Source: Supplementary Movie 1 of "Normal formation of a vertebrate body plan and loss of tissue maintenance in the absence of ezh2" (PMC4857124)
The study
The authors use a nonsense mutation in ezh2 (hu5670), which encodes the enzyme that places the repressive histone mark H3K27me3. By germ cell transplantation they make females with an ezh2 mutant germline, and so obtain embryos lacking both maternal and zygotic ezh2 (MZezh2 mutants). They ask what ezh2 does in embryonic development, including in the heart.

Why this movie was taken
It is the control for a matching movie of MZezh2 mutants. It shows a live, anaesthetised heterozygous sibling (MZezh2 hu5670/+: no maternal ezh2, one working zygotic copy) carrying Tg(myl7::GFP), which labels heart muscle cells green. Embryos were dechorionated, mounted in 0.25% agarose and imaged overnight on a Leica AF7000 microscope, between 1 and 2 days post fertilization, one picture every 7.5 min. Single panel, 141 frames; no clock, labels or scale bar in the frames shown. The exact start and end times are not stated. The paper identifies no structures in these frames beyond the GFP-labelled heart.

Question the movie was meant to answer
How do the GFP-labelled heart muscle cells, and the shape and position of the heart they form, behave over this period in a heterozygous sibling?

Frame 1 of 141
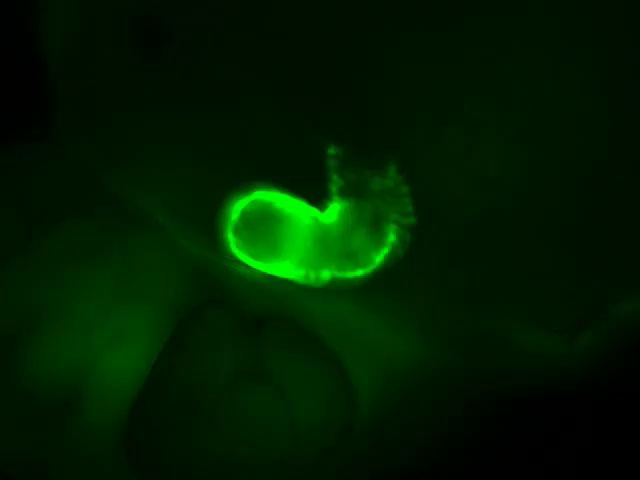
The embryonic zebrafish heart is a beating tube of myocardium around an endocardial lining, separated by extracellular matrix. Myl7, a myosin light chain, belongs to the contractile machinery, and its promoter here drives GFP in the heart muscle cells, so the reporter shows the myocardial wall but neither endocardium nor blood. In normal embryos between 1 and 2 days, the tube loops, cardiomyocytes are added at its ends, and ventricle and atrium balloon on either side of a narrowing atrioventricular canal. Ezh2 places H3K27me3, which helps keep inappropriate gene programmes silent. This sibling lacks maternal Ezh2 but has one working zygotic copy, so it tests whether zygotic supply sustains heart building and provides the baseline for MZezh2 mutants.

The myocardium already forms a continuous, hollow, bent tube. One end is a rounded sac with a strong, smooth GFP-positive wall, probably the future ventricle; the other widens into a fainter, patchy wall of scattered cells, probably the atrial, inflow side. A sharp notch between them marks the inner bend, possibly near the future atrioventricular canal. The comb-like wall edge on the faint side suggests movement during image capture, consistent with beating, though one frame cannot prove it.

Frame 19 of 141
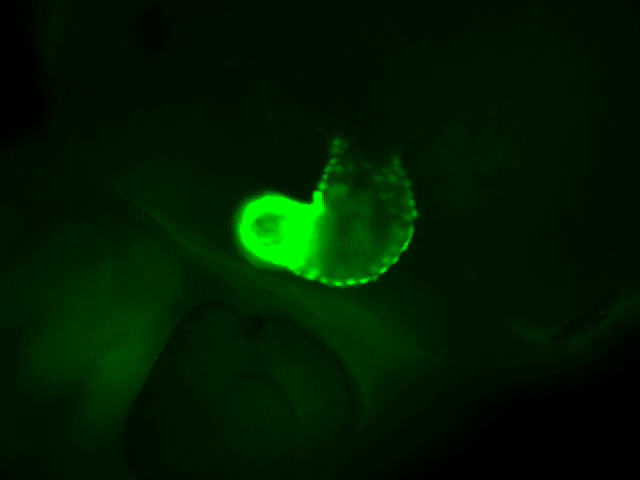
The heart is already beating, its two chambers alternating: it ends this interval with a compact, strongly GFP-positive probable ventricle beside a full, thin-walled probable atrium. Over about 2¼ hours the pictures go both ways. The ventricle is compact one picture after frame 1, but at about 1¾ hours it is wide again around a smooth lumen while the atrium is drawn in, and it is compact at the next picture. Twice the atrial wall appears doubled, because it moved during the exposure. The change since frame 1 is therefore another phase of the beat, not a stalled heart or lasting remodelling.

The eye stays still while the inflow tips creep away from it by under a tenth of the squeezed ventricle's length, a first hint of slow repositioning. A sharp step in GFP marks the chamber junction, probably the future atrioventricular canal.

When the atrium is full, its cardiomyocytes appear as evenly spaced beads, probably thick cell bodies joined by stretched, thin edges. The comb-like edge noted earlier was probably such cells smeared by wall motion.

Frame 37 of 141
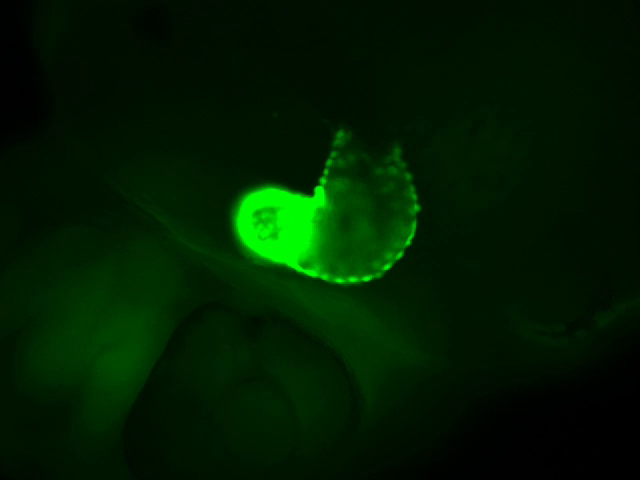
The heart goes on beating, with its two chambers working in alternation. Seven times in these 2¼ hours the atrium is caught contracted or moving, six of them beside a wide, thin-walled ventricle, and the heart is each time found again in its compact-ventricle, full-atrium form. Four of these wide-ventricle views come in successive pictures, which sample different beats. In several the atrial wall appears doubled, because it moved during the exposure. In one the walls near the inflow are drawn in although the ventricle has only partly opened, as expected if contraction starts at the inflow.

As the atrium contracts, its beaded cells crowd into a brighter, more continuous band, supporting the idea that filling stretches them apart. The ventricle's small, irregular clear centre is probably its lumen squeezed by thick, contracted myocardium, and need not mean trabeculae.

Compared in the same phase, the bend barely changes, but the inflow tips lie about a tenth of the squeezed ventricle's length farther from a motionless eye, so the heart is slowly moving. Pictures 7.5 min apart cannot give a heart rate.

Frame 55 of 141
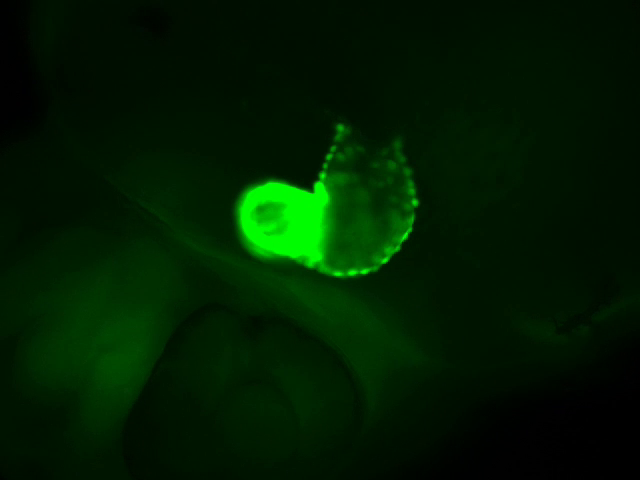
The heart keeps beating while it creeps farther from the eye. Six times in these 2¼ hours the ventricle is caught filled, its wall a thin ring, while the contracted atrium draws its cells into a continuous band. In two pictures the ventricle is partly open beside a full atrium; otherwise the ventricle is squeezed and the atrium full. That last form is the commonest single view, so the heart may dwell there, or sampling may happen to match a regular rhythm.

The edge of the strongly GFP-positive ventricular muscle slants across the heart when the ventricle is tightly squeezed and runs more squarely, with a clearer step at the outer curve, when its lumen is larger. The same squaring occurred in partly open views in the first two hours, so it follows the beat and is weak evidence for early constriction of the atrioventricular canal.

At matched phase the inflow tips are again nearly a tenth of the squeezed ventricle's length farther from the still eye. The heart itself is therefore moving, perhaps through looping or growth around it.

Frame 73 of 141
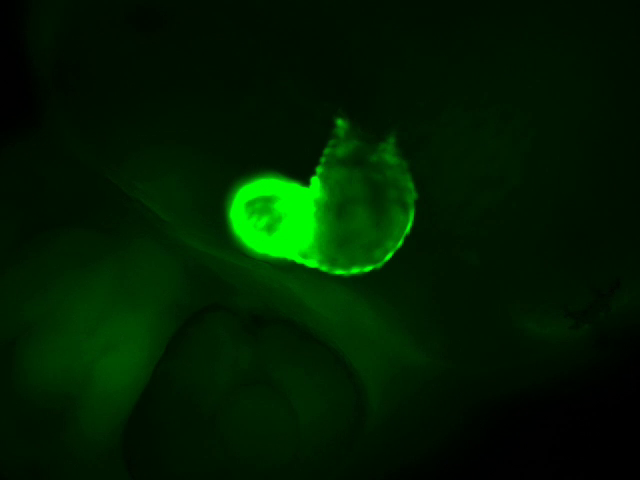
The heart keeps pumping, and enough phases are now sampled to suggest the order of its beat. In one group of pictures, three in a row, the atrial walls near the inflow are drawn in while the ventricle is still fairly small. In others the atrium is fully contracted beside a wide ventricle. In a third group the inflow half of the atrium is back at its full outline while the ventricle is still open, and in some of these only atrial cells near the junction are blurred. Contraction is known to start at the inflow in embryonic zebrafish hearts (PMC3473062). The third group is therefore more likely the ventricle starting to eject as the atrium refills than the ventricle refilling at rest, although single exposures give no direction.

In the current frame the ventricle is compact, the cells below the inflow tips blur and the outer atrial cells form a continuous line, so an atrial contraction is probably starting.

The squarer junction again follows the beat, standing out when the ventricle is open and flattening when it is squeezed. Matched for phase, the ventricle lies slightly farther from the atrium and the inflow end slightly farther from the eye.

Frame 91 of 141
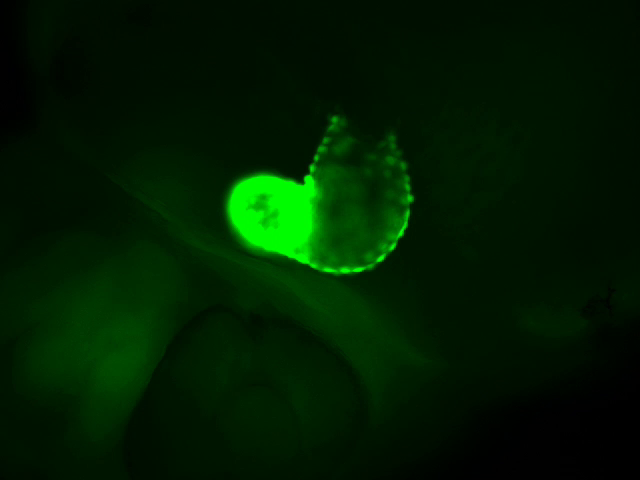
The heart goes on pumping, with its atrium caught moving in eight of these pictures. In several, the atrium is contracted or contracting into a wide, thin-walled ventricle. In another the ventricle is open while the atrial wall beside the junction is doubled but its far outer wall stays sharp, so only that part moved; this is probably the last part of the atrium to relax. One picture before the current one shows the reverse: the walls below the inflow tips are drawn in while the ventricle is still squeezed, probably the start of an atrial contraction.

The edge of the strong ventricular GFP lies nearer the atrium when the ventricle is open and retreats when it is squeezed, as now. Contracting ventricular muscle therefore probably draws the junction away from the atrium, which could help it refill, as occurs in mature hearts.

The atrial cells are sharp beads again. Their smooth outer line recurs in several squeezed-ventricle pictures, always with blurred cells at the inflow, so it marks early atrial movement.

At matched phase the filled ventricle is slightly wider than in the first hours, and since the start the inflow tips have moved about a third of the squeezed ventricle's length from the eye. Repositioning is slow but real.

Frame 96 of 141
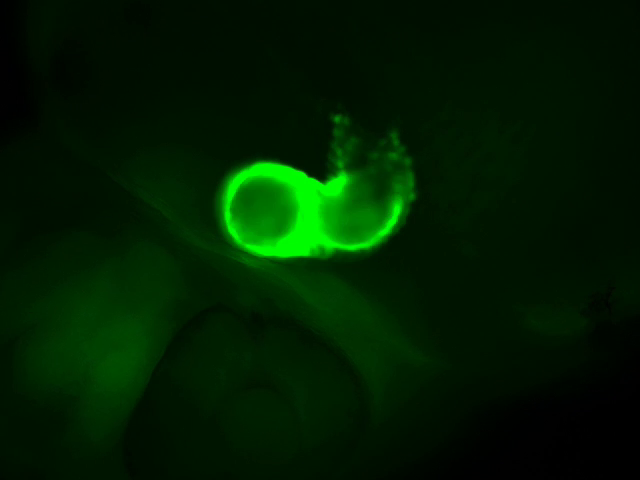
The atrium is now caught strongly contracted, with the ventricle widely filled beside it. Its wall near the ventricle has drawn in and its cells crowd into a continuous band, while cells at the inflow tip stay beaded and hardly move. The inflow end is therefore probably tethered. Alternatively, it may already be relaxing, if contraction spreads from inflow to ventricle as known in embryonic hearts.

One picture earlier, the atrial wall was doubled and the ventricle only partly open, so the atrium moved between full and contracted during that exposure. The ventricle's ragged centre again gives way to a smooth, round lumen, further evidence against trabeculae.

The link between ventricular opening and junction position in the last note was too simple: the strong GFP edge reached farthest toward the atrium when the ventricle was only partly open and the atrium full, so the contraction state of both chambers probably matters.

All this recurs within known beat phases, with no lasting remodelling visible over about 40 minutes.

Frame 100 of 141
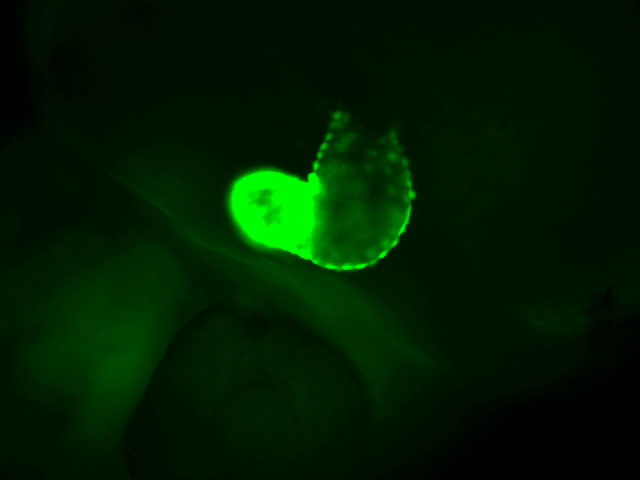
The heart completes more alternating beats, and its atrium passes from emptied to fully stretched. It is first contracted against a filled ventricle; now its cells form separate beads along a wide wall, while the ventricle has squeezed its lumen to a ragged remnant. In between, the atrial wall on the outer curve beside the junction is doubled, an inner continuous band against an outer row of beads, so it moved during that exposure, while the outer cells nearer the inflow were already sharp at their full outline.

The inflow tips themselves stay almost fixed in all these phases, which favours tethering, probably to the venous inflow tissue. Just below them the wall does move, so the atrium may both be tethered at its tips and contract and relax first near the inflow.

In one picture with the atrium full and the ventricle partly open, the ventricle's far end is drawn toward the atrium while the junction lies farther into it. The ventricle therefore shifts partly as a whole, so junction position reflects this displacement as well as how open each chamber is.

The last two pictures both show a squeezed ventricle, but in the first the cells below the inflow tips are blurred, probably an atrial contraction just beginning. No lasting remodelling is visible over these 30 minutes.

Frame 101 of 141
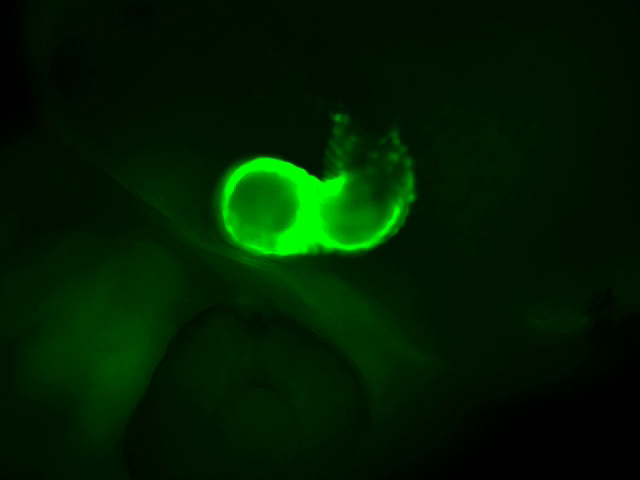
The atrium is now caught strongly contracted and moving, while the ventricle that was squeezed one picture ago is wide and filled around a smooth, round lumen. The two pictures sample different beats, 7.5 minutes apart.

Single atrial cardiomyocytes on the inner curve are smeared into short streaks running across the wall, so this wall moved during the exposure. The outer curve is doubled, with a continuous inner band near the junction and fainter outer beads, while cells nearer the inflow lie close to their full outline. The inflow half may therefore be relaxing already while the junction half is still contracted, as expected when contraction travels from the inflow (PMC3473062), but one exposure cannot show direction. The inflow tips again barely move.

The ventricle's lower wall also shows a faint inner zone, possibly because it was moving; blood itself is unlabelled. The strong GFP forms a waist with a wedge reaching into the atrium on the inner curve. The wedge is probably junctional muscle pulled and blurred by the beat. The waist recurs at each filling, but it is deeper than in filled views from the first hours because the ventricle has widened by about a tenth around an unchanged neck, so part of it may be lasting.

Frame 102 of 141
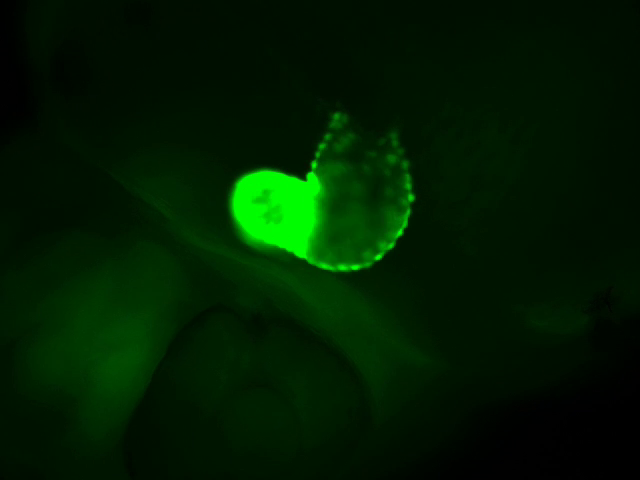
The heart is now caught in the opposite part of its cycle: the ventricle has squeezed its lumen to a ragged remnant, and the atrium is full. With 7.5 minutes between pictures, this is a different beat, not the end of the previous one.

The atrial cardiomyocytes are sharp, separate beads again. On the inner curve the short streaks have become a single row of beads, confirming that they were individual cells blurred by movement. The filled atrium bulges mainly toward the eye and beside the junction, while its inflow tips and upper outer wall hardly move, as expected if the inflow is tethered.

The waist and long wedge are gone, leaving a small knob of strong GFP at the inner-curve notch. They therefore deform with each beat; whether the canal is also narrowing for good can be judged only between filled views hours apart. The knob may be junctional muscle bunched at the bend. The ventricle's far end has moved toward the atrium, consistent with muscle shortening. The heart returns to its familiar form, with no remodelling visible from one picture to the next.

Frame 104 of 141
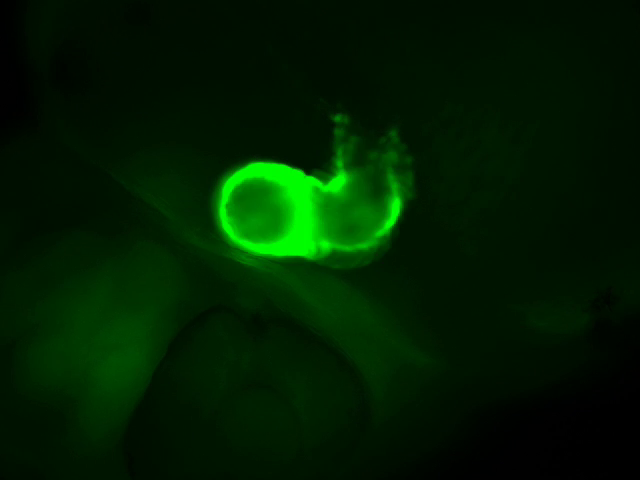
The heart is caught again with its atrium emptied against a widely filled ventricle, after a picture in which the ventricle was partly open beside a full atrium. These pictures sample separate beats. Because the atrium had refilled from its inflow end, the first view fits a ventricle beginning to eject better than one refilling passively, and the current view is the atrium filling the ventricle.

In the partly open phase, the strong GFP edge lies deeper in the atrium and the whole ventricle is displaced toward it, as seen before. Now the edge has retreated while the ventricle's far end extends outward, so the chamber lengthens as it fills.

The atrial cells form a bright inner band with a faint ghost of the full outline outside it. The wall therefore moved quickly during the exposure and probably spent most of it contracted, although crowding also brightens the band. A short bright segment at the inner bend, joined to the ventricle by a thinner strip, is probably bunched atrial or junctional muscle. The inflow tips again stay nearly fixed, and no lasting remodelling is visible over this short span.

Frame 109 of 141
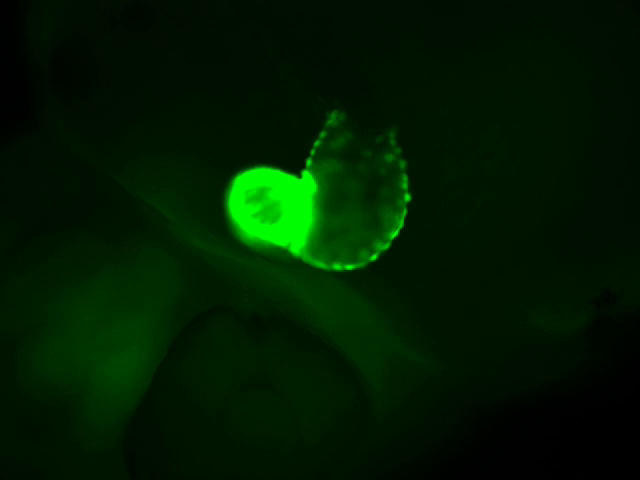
The heart continues its alternating beat, sampled in five separate beats: a nearly squeezed ventricle, two views of it progressively wider against a full atrium, an atrial contraction with the ventricle at middling size, and now a squeezed ventricle beside a refilled atrium. The ventricle's apparent reopening should not be read as the order of one cycle. If atrial contraction travels from the inflow, the wider views come earlier in ejection than the smaller ones, so these pictures happen to step backward through the beat.

The more open ventricle beside a full atrium is swung away from the eye, and it swings back in the squeezed and atrial-contraction views. In the wider-open phase, cells near the junction blur while the far outer atrial wall stays sharp; this is probably the last part of the atrium to relax, or a passive tug from the ventricle.

The thick GFP band between ventricular lumen and atrium narrows as the atrium contracts, and the inner-curve knob flattens. Both reform when the atrium refills and the ventricle ejects, so junctional muscle probably bunches and unfolds with each beat, perhaps as the canal closes and opens. No lasting remodelling is visible over this half hour.

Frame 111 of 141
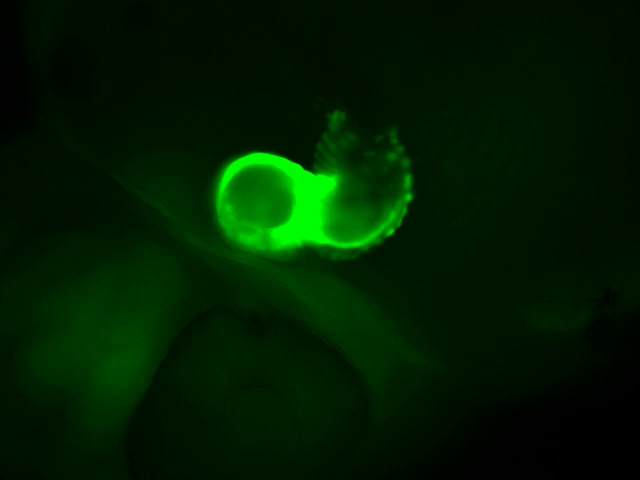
The heart is caught in two neighbouring phases around the start of ventricular ejection, in separate beats. First the ventricle is open around a smooth, round lumen while the atrium is nearly full; in the current picture it is wider still and the atrium beside the junction is still drawn in.

In the first view, only atrial cells near the junction are blurred. In the current one, the inner-curve cells streak and the outer curve is doubled near the junction into a bright inner band and faint outer beads, while cells toward the inflow are sharp at nearly their full outline. This fits an atrium relaxing from the inflow with its junctional part last. The opposite reading, contraction starting beside the ventricle, would run against the inflow-to-ventricle spread seen in other embryonic hearts (PMC3473062, PMC3751826). A ventricular tug could still add to the junctional blur.

The wedge of strong GFP returns at the inner bend. The last note's flattening of the knob is therefore not steady: it is long while the junctional atrium is contracted and flatter at other moments. The ventricle's mottled lower wall probably reflects rapid wall motion as ejection starts.

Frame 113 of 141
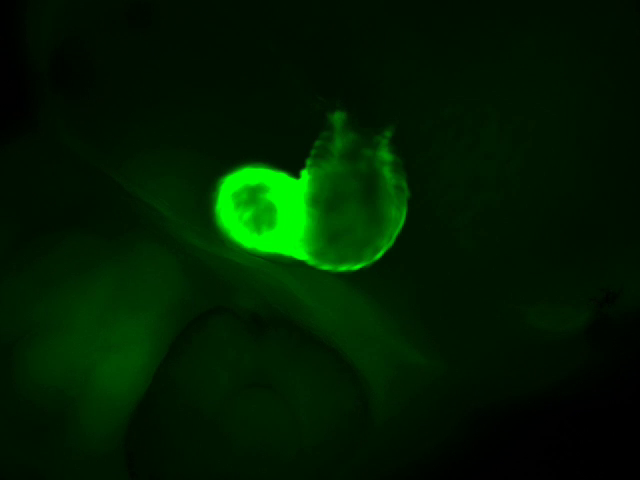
The atrium appears to be starting a contraction at its inflow side, now seen more clearly than in the similar views of earlier beats. After a view of squeezed ventricle and full atrium with sharp, beaded cells, the walls just below the inflow tips are now drawn in. Cells there streak inward on the inner curve and the wall is doubled on the outer curve, while the part beside the ventricle still bulges nearly as far. This fits contraction spreading from inflow to ventricle, as known in embryonic zebrafish hearts, where the pacemaker cells sit at the inflow (PMC3473062). Uneven refilling is an alternative, since direction cannot be read from a single exposure.

The ventricle's lumen is still ragged but larger and its far end reaches outward, probably early relaxation. The atrium may then begin contracting before the ventricle has fully reopened.

This view, with movement at the inflow and a small ventricle, contrasts with the earlier ones in which only junctional cells moved beside a large ventricle. The two probably mark the beginning and the end of one atrial contraction. The tips themselves remain fixed, so tethering still holds, and no lasting remodelling is visible.

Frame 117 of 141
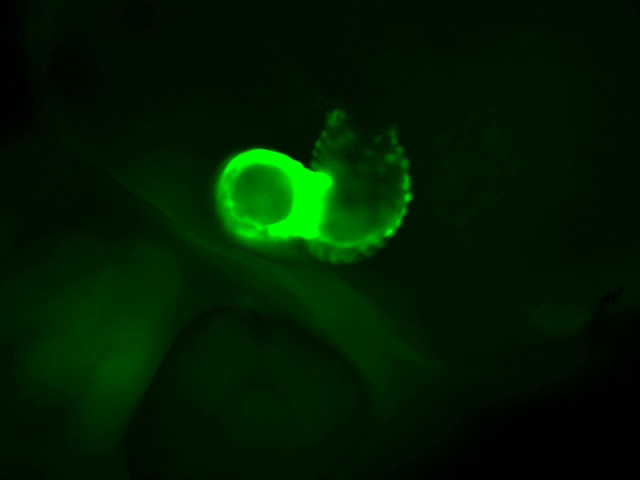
The ventricle is now caught wide while most of the atrium is already full, after three pictures in which separate beats were sampled with the ventricle squeezed and the atrium full. The ventricle's ragged remnant has become a large, smooth, round lumen, and the chamber has swung away from the eye.

Atrial movement is confined to the junction, where the eye-side wall is doubled and inner-curve cells streak, while far outer cells remain sharp beads at their full outline. This is nearly the reverse of the earlier view with movement at the inflow side and a small ventricle. Both fit one wave: atrial contraction begins at the inflow while the ventricle is small, and its junctional part is the last to relax, once the ventricle is full. The ventricle is then more likely starting to eject here than refilling, although a single exposure gives no direction.

The strong GFP wedge lies deep in the atrium at the inner bend although most of the atrial wall is still, so it does not require contraction of the whole atrium. Early ventricular contraction may bulge or push the junctional muscle in. The ventricle's mottled lower wall likewise fits fast motion. No lasting remodelling is visible over this half hour.

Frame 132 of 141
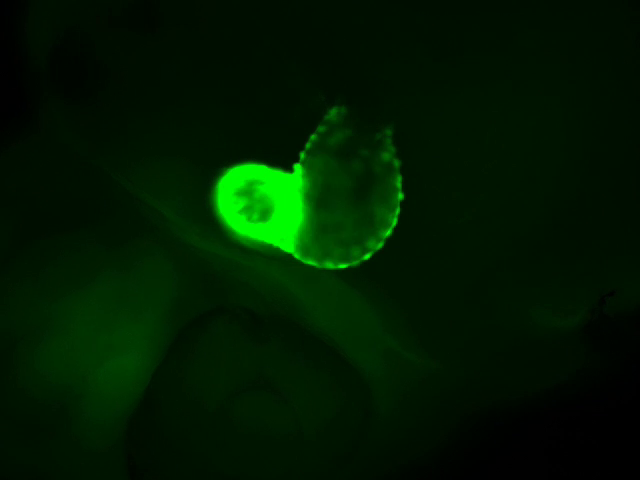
The heart keeps alternating its chambers over these nearly two hours, and the current picture catches the ventricle squeezed to a ragged lumen beside a full atrium of sharp, separate beads. In some intermediate pictures the ventricle is partly open while nearly every atrial cell is sharp, probably during ejection. Its strong GFP knob is then thick and set deeper into the atrium, so the knob can move in without atrial contraction at that moment.

In six pictures the atrium was caught contracted or moving beside a wide ventricle. Its inner-curve wall was pulled in so far that the bend became a deep V, and in some the knob was drawn into a thin strip, probably stretched junctional muscle. The inner-curve inflow tip stayed fixed, but outer cells just below the other tip streaked inward, so tethering may be firmer on the inner side than I implied.

The ventricle is now visibly ballooning. At matched filling its lumen section is about two-fifths larger than in the first third of the movie, and the chamber is about 15% wider while the neck at the junction has not widened, so the two chambers are more sharply separated. Outer curvature cells are known to spread during chamber formation (PMC13106787). A small change of focus cannot be excluded. The whole heart has also shifted toward the ventricle's far end by about a tenth of its length.

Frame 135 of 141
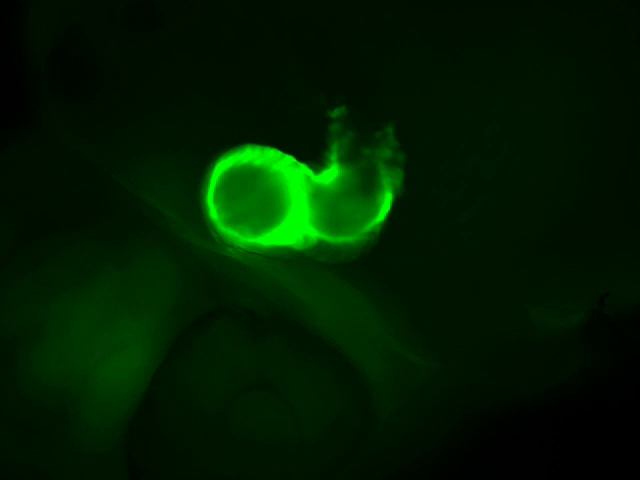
The heart is caught again with its atrium strongly contracted and its ventricle widely filled, after two more pictures, from separate beats, of a squeezed ventricle beside a full atrium. The atrial cells now crowd into a bright inner band, with a faint ghost of the full outline outside it, so the wall moved between full and contracted during this exposure.

On the inner curve the wall is pulled in below its fixed tip and the bend is a V. Outer cells below the other tip are blurred again, which supports weaker tethering on that side. The ventricle's upper wall shows oblique ridges, probably cardiomyocytes smeared as the wall moved.

In the two squeezed-ventricle pictures, the whole ventricle moved slightly toward the atrium and away from the eye. Its knob thickened although its lumen did not clearly enlarge, so displacement of the ventricle may itself push the knob in.

The filled ventricle is rounder and wider than in filled views from the first hours, and the junction forms a deeper waist between the chambers, which strengthens the case for ballooning. Nothing lasting changes within these three pictures.

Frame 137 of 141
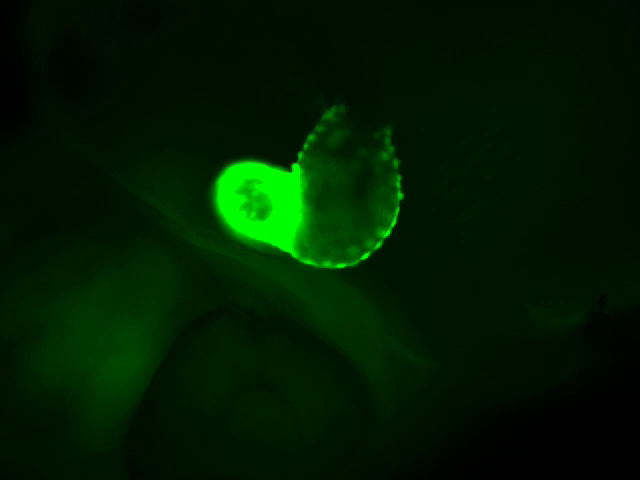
The heart goes from filling of the ventricle to a squeezed ventricle, with each picture taken from a separate beat. First the atrium is drawn in, with the bend still a V, but the ventricle's lumen is smaller than in the last picture, its far wall thicker and its inner edge ragged. Now the ventricle has squeezed that lumen to a remnant, and the atrium is full, its cells back to sharp beads.

The first view is probably a slightly earlier moment than the last note's, with the atrium still emptying and the ventricle still filling: the atrium's faint outer ghost is clearer, its inner band weaker, and the walls below the inflow tips are drawn in. When the ventricle is thought to be ejecting, the inflow half of the atrium has instead already returned to its full outline. A ventricle that begins contracting before any of the atrium has refilled is thus less likely, though one exposure gives no direction.

The inner-curve strip has shortened back into a small knob, consistent with elastic recoil or bunching. No lasting remodelling is visible between these pictures.

